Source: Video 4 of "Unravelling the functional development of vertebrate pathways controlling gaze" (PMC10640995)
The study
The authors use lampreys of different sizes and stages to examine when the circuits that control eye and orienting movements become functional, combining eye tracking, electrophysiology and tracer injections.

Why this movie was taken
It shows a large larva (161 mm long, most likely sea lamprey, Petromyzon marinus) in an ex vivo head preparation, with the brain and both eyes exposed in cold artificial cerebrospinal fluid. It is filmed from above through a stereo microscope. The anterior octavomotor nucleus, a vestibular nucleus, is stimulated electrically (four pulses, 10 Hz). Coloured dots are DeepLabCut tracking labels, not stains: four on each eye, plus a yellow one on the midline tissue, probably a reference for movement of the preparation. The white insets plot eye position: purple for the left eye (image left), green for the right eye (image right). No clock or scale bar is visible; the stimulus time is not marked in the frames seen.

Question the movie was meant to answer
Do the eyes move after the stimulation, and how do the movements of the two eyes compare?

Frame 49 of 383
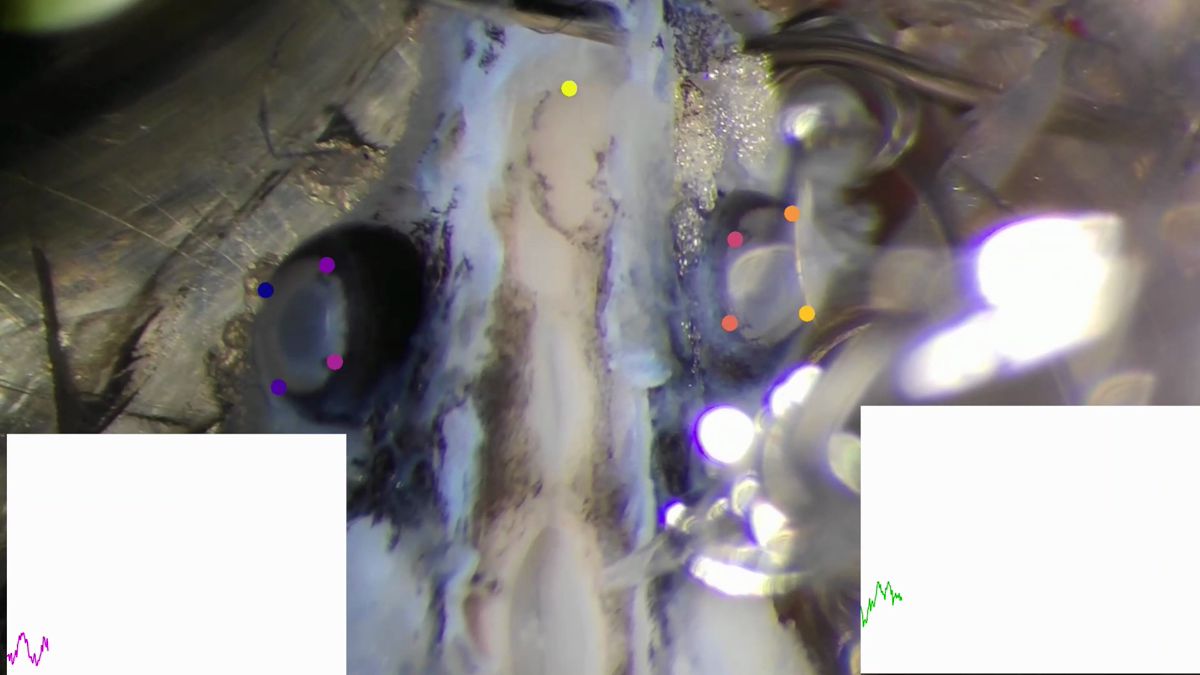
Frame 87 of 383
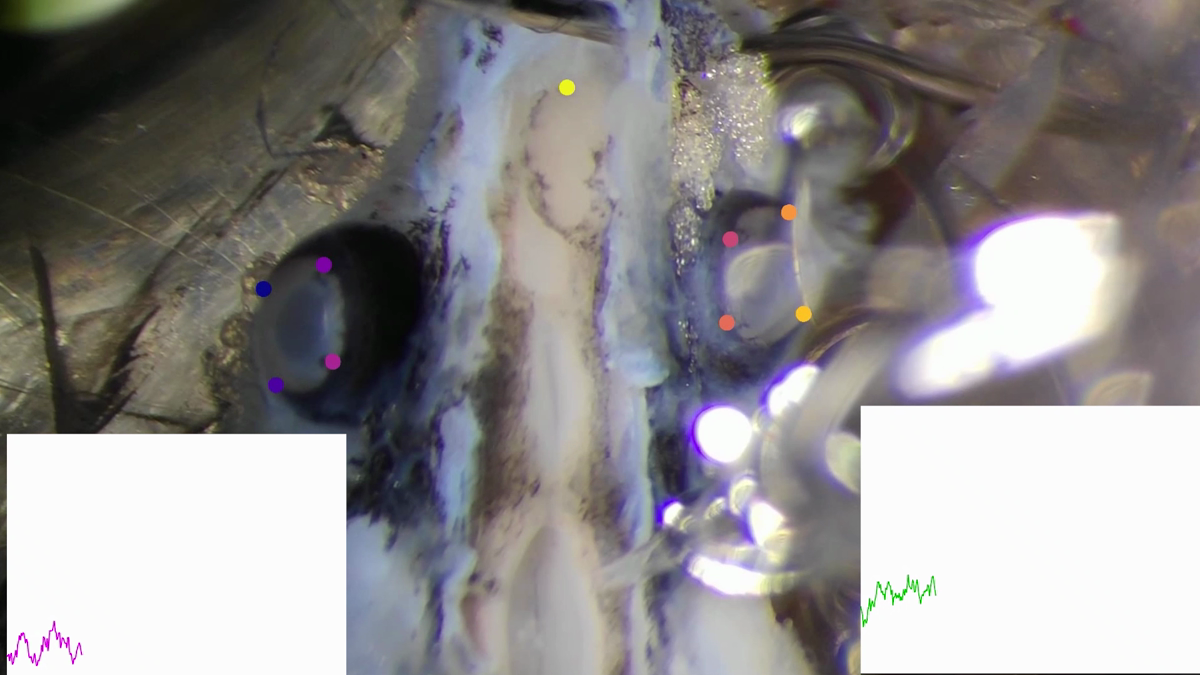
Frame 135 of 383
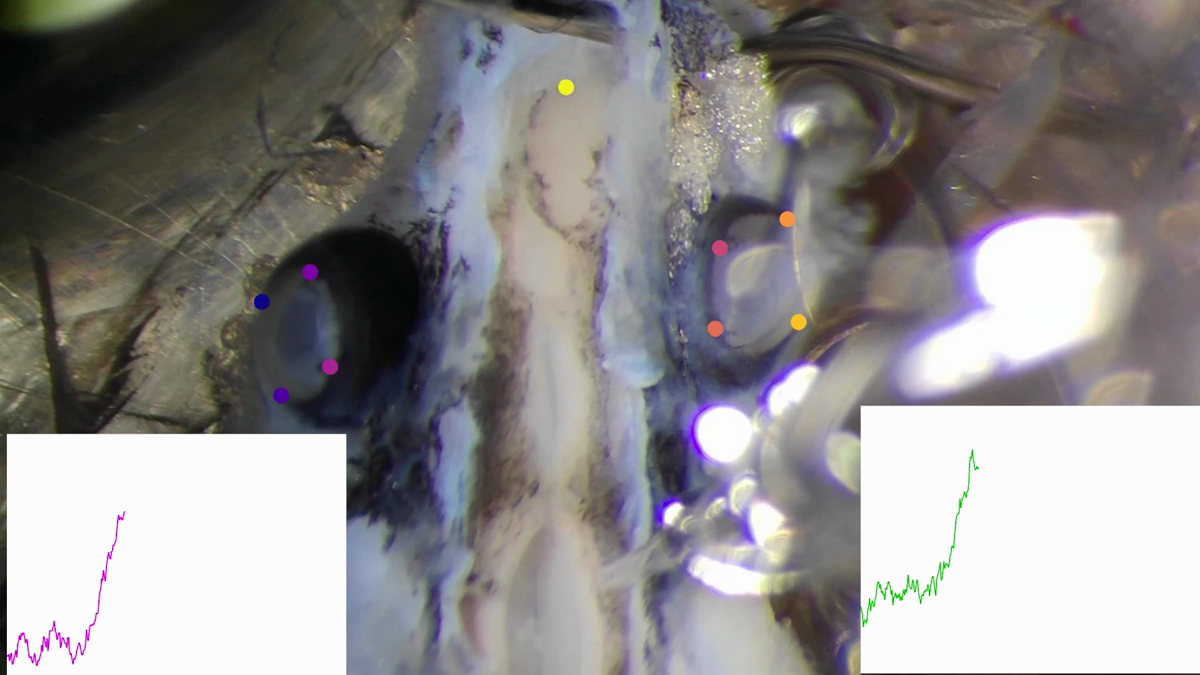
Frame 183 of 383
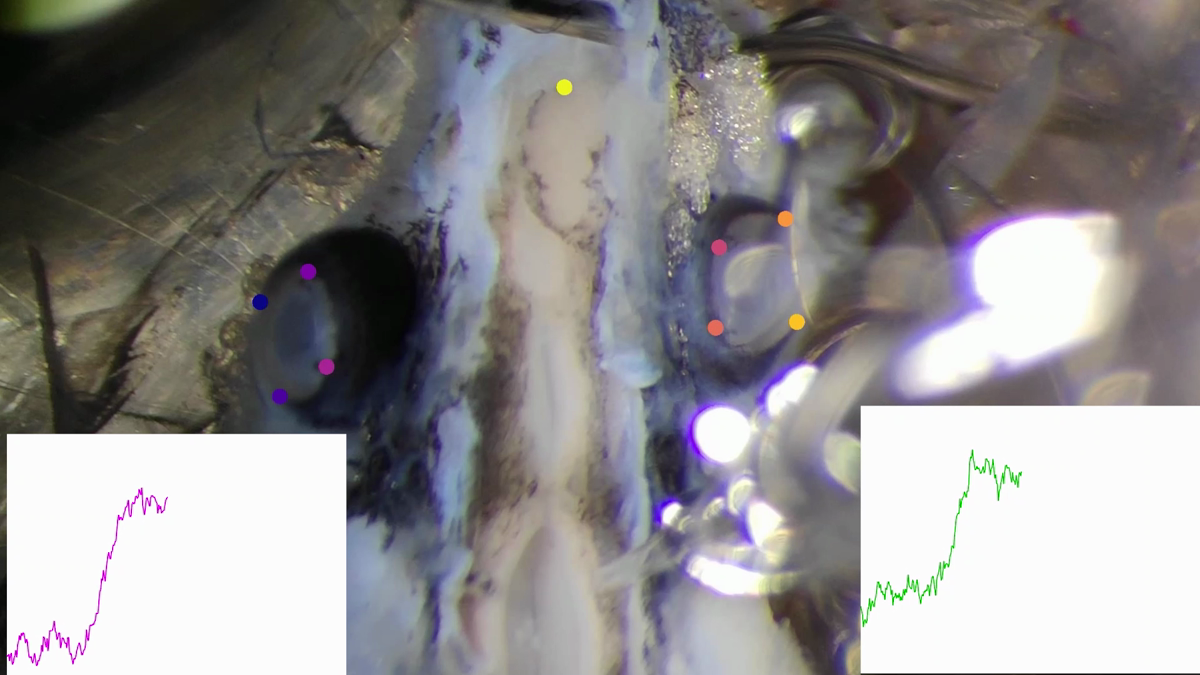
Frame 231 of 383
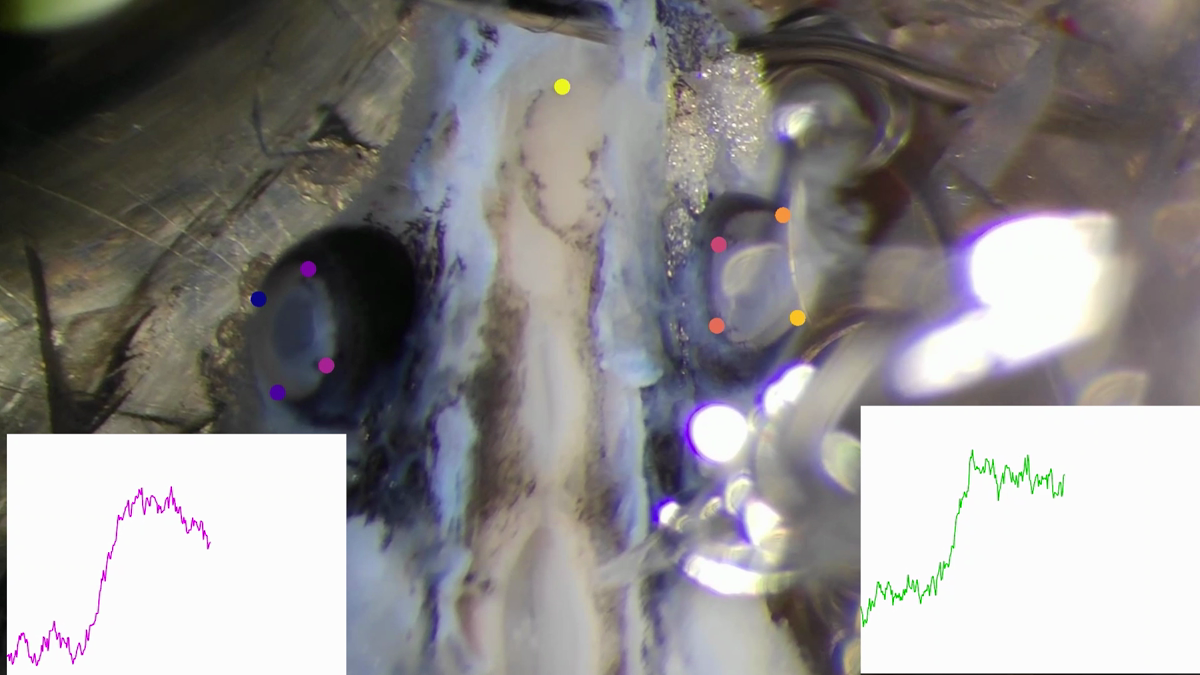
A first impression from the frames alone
The evoked eye movement probably outlasts the stimulus train. Both eyes leave rest shortly after frame 90 and keep turning until about frame 150, one smooth rise over roughly 55 frames, then hold. Four pulses at 10 Hz span only about 0.3 s from first to last. Unless the file was recorded or slowed to something like 180 frames per second, the rise continues after the last pulse. At an ordinary video rate most of the rise, and all of the plateau, would be self-sustained. Candidate causes are persistent firing in vestibular or reticular neurons (a velocity-to-position, integrator-like step), repetitive motoneuron firing, or very slow contraction of cold larval muscle. A brief command turned into a held eye position would be notable in a larva whose eyes are still under skin. The frame rate and stimulus time are not shown, so this is conditional.

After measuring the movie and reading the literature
Larval lamprey eye movement outlasts brief brain stimulation
In one large lamprey larva, about a third of a second of electrical pulses to a balance centre makes both eyes move for about 0.8 seconds and then drift part of the way back over several seconds; the paper already plots this slow movement, and what prolongs it is untested.

The cause cannot be tested here: no recording of nerve or muscle lasts until the eye peaks, and there is no direct muscle stimulation. What can be tested is whether the movement outlasts the train, and in this larva it does, in 2 of 2 eyes.

Tracking each lens against midline tissue, the eyes leave rest at frames 90-94, reach half amplitude at 109-111 and 90% at 130-132, and peak at 141-149. Skin and a glare spot shift at most 1.4 px, against 7.4 px (left) and 12.4 px (right), so drift is not the main cause, although a little locked preparation movement is present. Tissue beside the right eye moves with it, and rotation was not separated from translation. The hold is short: half the displacement is gone by frames 235 (right) and 289 (left). The shared shift after frame 300 belongs to the whole preparation.

The time base is in the paper. Fig. 1H plots this larva with a one-second bar; its trace lasts about 6.1 s, giving about 63 frames per second. Because an evoked movement cannot precede its stimulus, the fourth pulse comes at the latest near frame 109-113, when the eyes are half way. Half of the rise, the hold and the decay follow the train.

It repeats in 1 of 2 other AON-stimulated larval movies. Movie 1 (145 mm) shows one slow rise, almost all after the last tick marked in Fig. 1D. Movie 3 (68 mm) does not show it: the response is small and about as long as the train. The postmetamorphic animal of Movie 2 makes four separate jerks.

The finding is in the source paper, which reports a single slow larval movement against four rapid ones later. The authors argue that larval muscle is activated pulse by pulse, so the slowness lies in the eye and orbit. Supplementary Fig. 1 supports the first part. But the record ends about 0.27 s after the last pulse, and the one larval example has a further burst about 0.16 s after that pulse, absent in the adult. I infer that orbit mechanics alone would not keep the eye moving outward once force has ended. Slow larval muscle is my first choice (about 55%); continued firing is a serious rival (about 30%); a true integrator is poorly supported.

Overall: observation confirmed; "outlasts the train" supported for this larva; "self-sustained" undecided. What remains beyond the paper is the explicit timing bound and the unremarked EMG burst.

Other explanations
1) Continued neural firing after the train contributes substantially. FOR: one larval EMG example has a burst about 0.16 s after the fourth pulse; one 67 mm larva has further peaks and a new rise 1-3 s after the train (Fig. 1C); one 118 mm larva moves only 1-2 s after a pretectal train (Fig. 3A). AGAINST: single noisy examples from other animals, one muscle, not quantified; no record beyond about 0.27 s; Movie 3 returns quickly. About 30%.
2) A velocity-to-position integrator. FOR: brief hold and residual offset. AGAINST: half the displacement is lost within about 2-3 s; residual may be drift; untested. About 5%, within rival 1.
3) Slowed or fast-recorded video with the whole rise inside the train. AGAINST: the 1 s bar gives about 63 fps, not about 180. Below 3%, unless the bar is wrong.
4) Preparation or camera movement. Midline, skin and glare controls exclude it as the main cause, though they show up to 1.4 px of locked motion. Below 2% for the main rise.
5) Current spread to nerve or muscle: would change the route, not by itself the duration. Not excluded.

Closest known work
PMC10640995 (source, opened): nearest. Same slow larval movement, plotted and ascribed to eye/orbit development. Left over: only the explicit lower bound on how far it outlasts the train, and the unremarked post-train EMG burst.
PMC9365791 (opened by keyword): EMG size grows with AON-evoked eye movement in lampreys with a developed visual system; passages read do not address larvae or persistence.
PMC6975485 (opened): in rat integrator slices, 0.2 s of 100 Hz stimulation raises EPSC frequency for seconds. Same idea, different species, no eye movement.
PMC5050213 (opened): zebrafish larval eyes drift back after saccades with time constants 1.8-3.8 s, modelled with a leaky integrator. Similar decay scale, spontaneous saccades.
PMC6936144 (search abstract only): zebrafish larval oculomotor integrator.

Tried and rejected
Colour tracking of printed dots lost labels and was replaced by lens template matching. An earlier run failed on memory. Automatic digitising of the Movie 1 inset failed twice; Movie 1 was read from frames and Fig. 1D. Figure files were not reachable in the sandbox, so figure times were read by eye. The claimed plateau after frame 153 was cut to a short hold with slow decay. My earlier statement that Movie 3 also repeats the effect is withdrawn: its rise is about as long as the train. A search for lamprey eye muscle fibre types found nothing relevant.

